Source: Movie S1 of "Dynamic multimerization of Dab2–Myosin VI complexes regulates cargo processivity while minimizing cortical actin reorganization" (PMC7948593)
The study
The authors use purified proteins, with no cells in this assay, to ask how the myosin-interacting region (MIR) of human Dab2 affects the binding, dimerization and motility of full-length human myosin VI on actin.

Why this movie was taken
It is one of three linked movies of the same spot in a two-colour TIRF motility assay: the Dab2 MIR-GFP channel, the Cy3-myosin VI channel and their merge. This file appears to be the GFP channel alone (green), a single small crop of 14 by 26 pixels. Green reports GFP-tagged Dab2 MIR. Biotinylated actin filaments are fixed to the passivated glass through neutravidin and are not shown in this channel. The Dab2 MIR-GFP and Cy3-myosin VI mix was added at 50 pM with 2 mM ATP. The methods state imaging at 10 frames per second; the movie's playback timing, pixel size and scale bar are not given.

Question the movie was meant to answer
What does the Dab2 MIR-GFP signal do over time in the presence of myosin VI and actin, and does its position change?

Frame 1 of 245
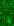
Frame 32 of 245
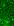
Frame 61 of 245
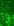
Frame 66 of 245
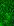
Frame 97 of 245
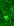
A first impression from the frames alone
The pre-run complex may lie on a different line from the run, as if it changed filaments before departing. In the sampled frames the early MIR-GFP signal shifts toward the bottom and slightly to the left (frames 1, 7, 21, 28, 35). When two patches appear (49, 61, 63), the upper one lies up and to the right of the lower one. These positions fit roughly one line leaning right. The run instead leaves up and to the left (70, 77, 84, 97), about two camera pixels left of the earlier upper patch at the same height. A simple wait followed by walking on one straight filament would not give two lines. Inference: the complex may have sat on, or moved slightly along, a second filament and then transferred to the run track at a crossing. That would explain both the six-second wait and the early movement toward the bottom without myosin VI walking backward. Two separately held complexes, or a complex pivoting on a tether, could look the same. Positions are read by eye from a weak signal.

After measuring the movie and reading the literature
Waiting motor starts beside its later path
In one recorded event, a glowing motor-adaptor spot starts about one and a half pixels beside the path of its later run and shifts back onto it, which could mean a change of actin filament, but the actin was not shown and a second spot nearby could explain it equally well.

Filament transfer is not shown here. It would need an image of the actin, proof that one molecule made the trip, and repeats. No actin image or second event exists in the files, and the molecule test was mixed.

Myosin VI walks along actin, and the adaptor Dab2 helps two copies pair up. In this single event a Dab2-GFP spot lingers and then runs. The matching Cy3-myosin VI movie allowed an independent check. In both colours the spot in frames 1-24 lies about 1.5-1.6 px to the right of the later run line. Extrapolating parts of the run itself never missed by that much: at most 0.46 px in GFP and 0.84 px in Cy3, over 14 overlapping blocks each. So the off-line start is real in 1 of 1 event and 2 of 2 channels. The spot was not simply waiting: its centre shifted down and left at 0.08-0.11 px per frame, similar to the run's 0.11.

The later part, frames 31-65, is less clear than first described. Two patches appear at once in some frames, but under a strict test only 2 of 7 GFP and 3 of 7 Cy3 windows stand out from the run. The lower patch, which leads into the run, lies near the run line in 6 of 7 Cy3 windows but only 4 of 7 GFP windows; the upper patch is the off-line one. Much of the leaning line in these frames thus comes from a second patch, not from the runner.

Did one complex change filaments? The speed and direction of the early shift fit a motor walking to a crossing, and simulations lean that way. Against this, two fixed sites with changing brightness fit slightly better by BIC, Cy3 brightens as if another motor arrived, and other binding events do not trace a second filament. A bent or loose filament remains possible. Drift is unlikely, but no fixed mark was available.

The paper uses the event to show that adaptor and motor travel together. Fig. S1 appears to plot it with the early dip visible, but on one axis, and calls it a single complex. Its scale bars disagree with 10 frames per second, so the wait in seconds is uncertain.

Choice of track at crossings is known for myosin Va cargo. A paper titled 'Myosin VI has a one track mind...' is cited in PMC4377546 but could not be read.

Verdict: a real off-line start; transfer is possible, about 30%, and a two-complex account is somewhat more likely, about 45%.

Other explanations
These overlap with a second filament, which is why the shares are given by molecular story.
1. Two or more complexes and no transfer: one binds off-line, another lands and runs. For: BIC, Cy3 rise in frames 13-24, a second patch in some frames. Against: simulation leans to a moving spot; total Cy3 does not halve when the upper patch goes. About 45%.
2. One complex transferring between filaments: about 30% (see best explanation).
3. One bent, branched or loosely held filament. For: a curved start cannot be excluded without actin; sparse biotin holds (methods). Against: small run scatter, and much of the early shift is along the track. About 15%.
4. Stage drift or channel misregistration. Against: both channels agree to about 0.2, 0.4 px, and two patches at once in some frames. No fixed mark exists in frames 1-30, so slow drift is not strictly excluded. About 5%.
5. Pivot on a tether, noise or compression: about 5% together. A separation of about 3 px is about 0.24-0.5 um (pixel size inferred), too long for one complex, and two separately encoded channels agree.

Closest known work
Nearest opened: PMC5461480 (passages): myosin Va liposomes at suspended actin crossings go straight 62%, turn 33%. Same: choice of track at crossings. Differs: myosin Va, about 10 motors per cargo, actin labelled. What would be left as new is only a possible single case for adaptor-bound myosin VI, not demonstrated.
PMC7948593 (source; passages, Fig. 2, Fig. S1): same event plotted along one axis.
PMC4377546 (passages): says single myosin V and VI have different stepping dynamics at actin intersections (citing Ali 2007) and lists Ali 2013, 'Myosin VI has a one track mind versus myosin Va when moving on actin bundles or at an intersection'. Ali 2013 is the closest by title and would argue against easy switching; it was not found in two searches and not read.
PMC8908270 (passages): same assay with adaptor GIPC, which does not make myosin VI processive; no crossing in passages read.
PMC9342898 (passages): partners regulate myosin VI unfolding; no filament switching in passages read.
PMC8113857 (passages): commentary on the source; no crossing in passages read.

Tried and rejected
Hopping of one spot between upper and lower places, frames 31-65: no anticorrelation (GFP -0.02, Cy3 +0.40; design null -0.15).
Tracing a second filament from other binding events: 3 GFP and 15 Cy3 events give no clear line.
Counting complexes from brightness: Cy3 12-frame means range 1857-2693 with no clean halving.
Single jump between two places: worse than a linear walk (BIC 119 vs -73; -115 vs -239).
Unrestricted two-spot BIC as proof of two patches: rejected, since run windows reach 91 (GFP, 85-90) and 96 (Cy3, 91-96) by fitting distant spots. The restricted test passes in only 2 of 7 and 3 of 7 windows.
Averaging the lower patch's offset: unusable, as some fits jump to side spots.

